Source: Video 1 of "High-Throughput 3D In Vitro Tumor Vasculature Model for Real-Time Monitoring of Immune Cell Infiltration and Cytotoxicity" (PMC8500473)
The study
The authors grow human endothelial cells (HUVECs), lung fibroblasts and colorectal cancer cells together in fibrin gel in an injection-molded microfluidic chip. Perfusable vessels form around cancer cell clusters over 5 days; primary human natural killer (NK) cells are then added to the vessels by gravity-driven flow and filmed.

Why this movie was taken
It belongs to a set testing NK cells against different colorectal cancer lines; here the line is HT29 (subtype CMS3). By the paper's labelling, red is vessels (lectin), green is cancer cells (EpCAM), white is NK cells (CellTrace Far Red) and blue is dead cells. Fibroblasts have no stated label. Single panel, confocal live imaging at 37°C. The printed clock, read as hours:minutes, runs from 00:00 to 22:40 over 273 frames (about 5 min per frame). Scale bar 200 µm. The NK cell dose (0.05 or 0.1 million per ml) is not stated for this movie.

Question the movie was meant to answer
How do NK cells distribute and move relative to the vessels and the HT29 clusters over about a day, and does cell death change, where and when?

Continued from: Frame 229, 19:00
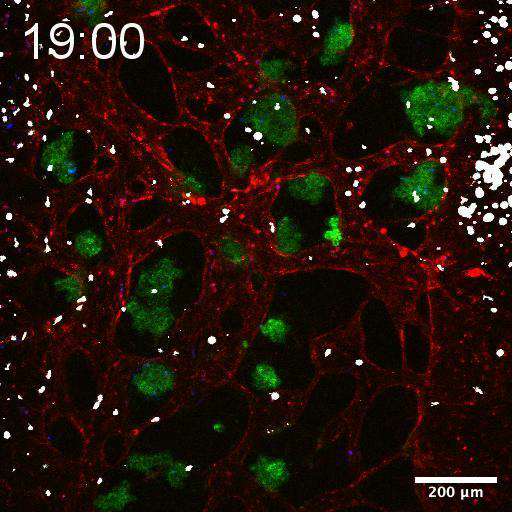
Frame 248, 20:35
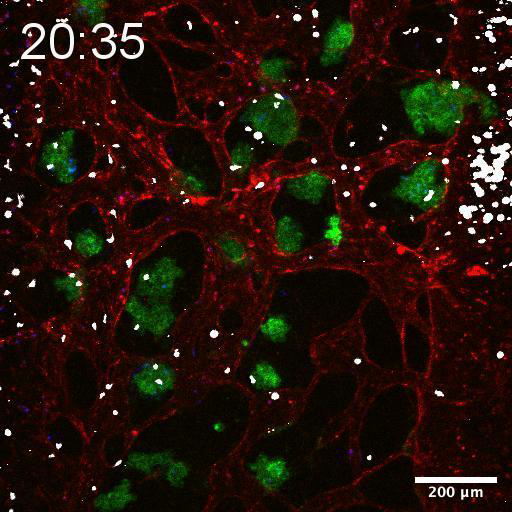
NK cells now hold several left-hand HT29 tumors at once, and exchange between them rather than massing on any one. On the upper paired cluster, overlap continues from 19:00 until 20:10, lapses at 20:15 to 20:20 and returns at 20:25, so slow probing lasts well over an hour. The lower-left cluster is overlapped in every frame from 19:35 while the NK signal shifts and reshapes, and the tumor below the paired clusters from 19:25, by two cells at 20:35. This is either adhesion with continued scanning or one cell replacing another. At the small left-hand cluster, two or three overlap the EpCAM signal by 20:20, yet by 20:35 they lie beside it or are gone.

New overlap also forms from 20:10 on the lower of the two small central tumors, while the large upper-right cluster ends with fewer NK cells.

On the upper-left cluster, a second dead-cell focus appears abruptly beside the old patch at 20:30, with the nearest NK cell about 50 µm away. It could be delayed killing after earlier visits or unrelated death. All tumors stay intact and EpCAM-positive, so recruitment still outpaces effective killing, probably because activation is weak or inhibited.

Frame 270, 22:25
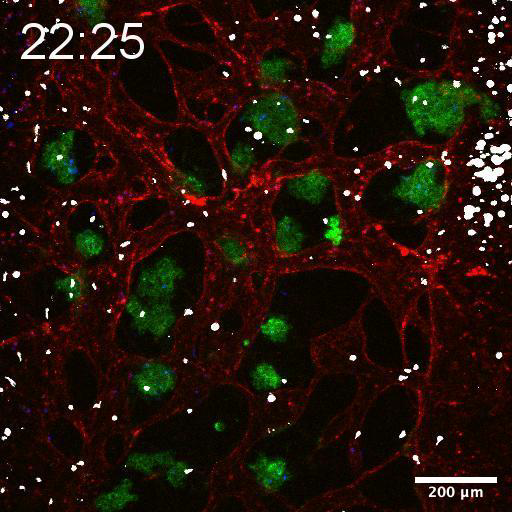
NK cells now occupy left-hand HT29 tumors for long spells, while death appears mostly elsewhere. At the small left-hand cluster, NK overlap is almost continuous from 20:40, with two cells over the tumor at 22:05, until all have left by 22:20; individuals may exchange. EpCAM stays intact, with no clear dead-cell signal on the tumor. In another tumor line, granule killing by primary NK cells needed contacts of only 10 to 20 min (PMC5216932), so contact time alone probably does not limit killing here, although damage could lag.

On the paired clusters, NK overlap leaves the upper tumor after 21:10 and is on the lower one in every frame from 21:15, as one cell crawling across or a replacement. The lower-left cluster is also overlapped throughout, again without dead-cell signal. NK cells appear along the lower-right vessels too, so patrol continues nearly a day in.

On the lowest central HT29 cluster, dead-cell foci emerge from about 21:20 and sharpen by 22:00, with no NK cell within about 30 µm for the preceding hour and more. That points to spontaneous or long-delayed death. Foci inside the upper-central cluster also strengthen, and the enlarged upper-left patch persists.

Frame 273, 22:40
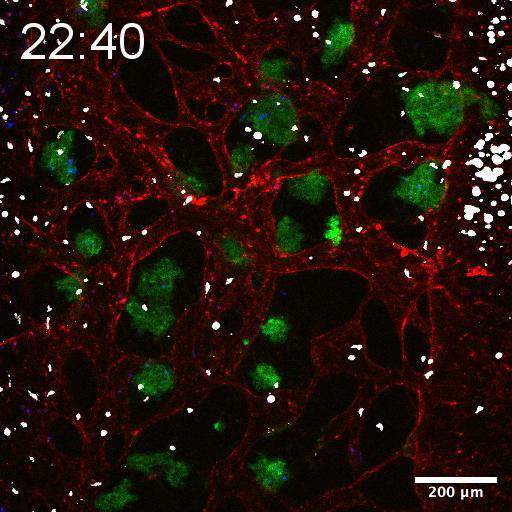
NK cells are still probing, releasing tumors and entering gel as the movie ends. On the HT29 tumor below the paired clusters, a second NK cell joins the one already there by 22:30, both reshape, and only one clearly overlaps by 22:40, with another at or just below the border. On the lower paired cluster, NK signal stretches at 22:35 and rounds up again almost in place, fitting adhesion with continued probing. At the lower-left cluster, contact shifts to the outer edge.

In the lower-right island, an NK cell seems to leave the vessel wall, elongate and advance about 60 µm into tumor-free gel in 15 min. This supports partly random interstitial search.

Dead-cell foci on the upper-left, upper-central and lowest central clusters are all still present, the last without an NK cell beside it, and tumors remain intact and EpCAM-positive. Over nearly 23 hours, HT29 clusters are reached repeatedly, yet death stays in small foci, a few of them at visited borders, with a modest rise in the last two hours. Weak triggering or inhibition could explain this, but delayed killing, or separation in depth, cannot be excluded.

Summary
HUVEC vessels enclose avascular islands of gel holding HT29 clusters, so NK cells must adhere, cross endothelium and migrate through fibrin to reach the tumor. NK cells begin mostly round and scattered (00:00), then build a dense band at the right margin over the first two hours. From about 00:45 many elongate, and by 01:30 to 02:15 they patrol along vessels. Contacts with HT29 clusters follow from about 02:00, and probable crossing of open gel from about 08:00. Thereafter NK cells move repeatedly between vessel, gel and tumor, scanning the large upper-right cluster around 12:00 to 18:00 and the left-hand clusters from about 16:00 to the end. NK objects in the left vascular bed rise from about 8 to 30, and those overlapping tumors from about 7 to 19. Most visits are brief, but some tumors are occupied for hours, probably by cells exchanging.

HT29 clusters keep their shape throughout and none loses EpCAM locally; the signal dims by about a fifth in touched and untouched clusters alike. Death stays in small foci, so any killing is local and slow. Weak activation or inhibition probably limits it.

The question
The movie answers it partly. NK distribution and movement are clear: margin accumulation (03:20), wider vessel use and gel entry (08:30), then broad tumor access, including the left side (15:55, 22:40). Extravasation is likely for cells in open gel but is not proven without depth.

Death changes modestly, and not always near NK cells. A patch grows on the upper-left cluster in the first two hours with no NK cell close by, while old spots on the upper-right cluster fade over the first nine. Foci that appear at 09:15 to 09:30 on the cluster below the paired ones and on the upper-central cluster lie where NK cells had just been, and are the best killing candidates; more form around the former by 17:00. Late foci arise on the upper-central (from 17:40), upper-left (20:30) and lowest central clusters (from 21:20), the last with no NK cell near. Dead-cell spots also accumulate outside tumors at the left margin after 14:00. In the companion movies, dead-cell signal spreads to roughly 6 to 8% of tumor area with SW48 and LoVo, against about 1% here, although display scaling may differ. A second HT29 field shows small foci too. Which cells died, and whether NK cells killed them, remains unresolved without a shown NK-free control.

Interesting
1. Round, nearly fixed NK cells coexist with motile neighbours; one at the upper-central cluster holds its place in over 90% of frames. They could be quiescent, trapped or dying, with bright NK signal hiding dead-cell dye. I am confident of the behaviour, not the cause. Unsaturated 3D imaging with viability and activation markers would test it.

2. A tiny EpCAM-positive body beside the central island, once overlapped by an NK cell, sits still for hours, shifts roughly 50 µm between about 09:45 and 15:45, then stops, while larger clusters hardly move. It could be a migrating HT29 cell, a fragment or cargo pulled by stroma. It tracks as one object. Nuclear labelling and fibroblast tracking would distinguish these.

3. Most HT29 clusters enlarge by only about 10 to 20% in projected area in nearly 23 h, although HT29 cells in culture typically double in about a day. A cluster almost free of NK contact grows similarly, so NK killing need not explain it. Confinement or slow cycling could. I am moderately sure, since growth in depth is unseen. Volumetric imaging with a cell-cycle reporter, with and without NK cells, would test it.

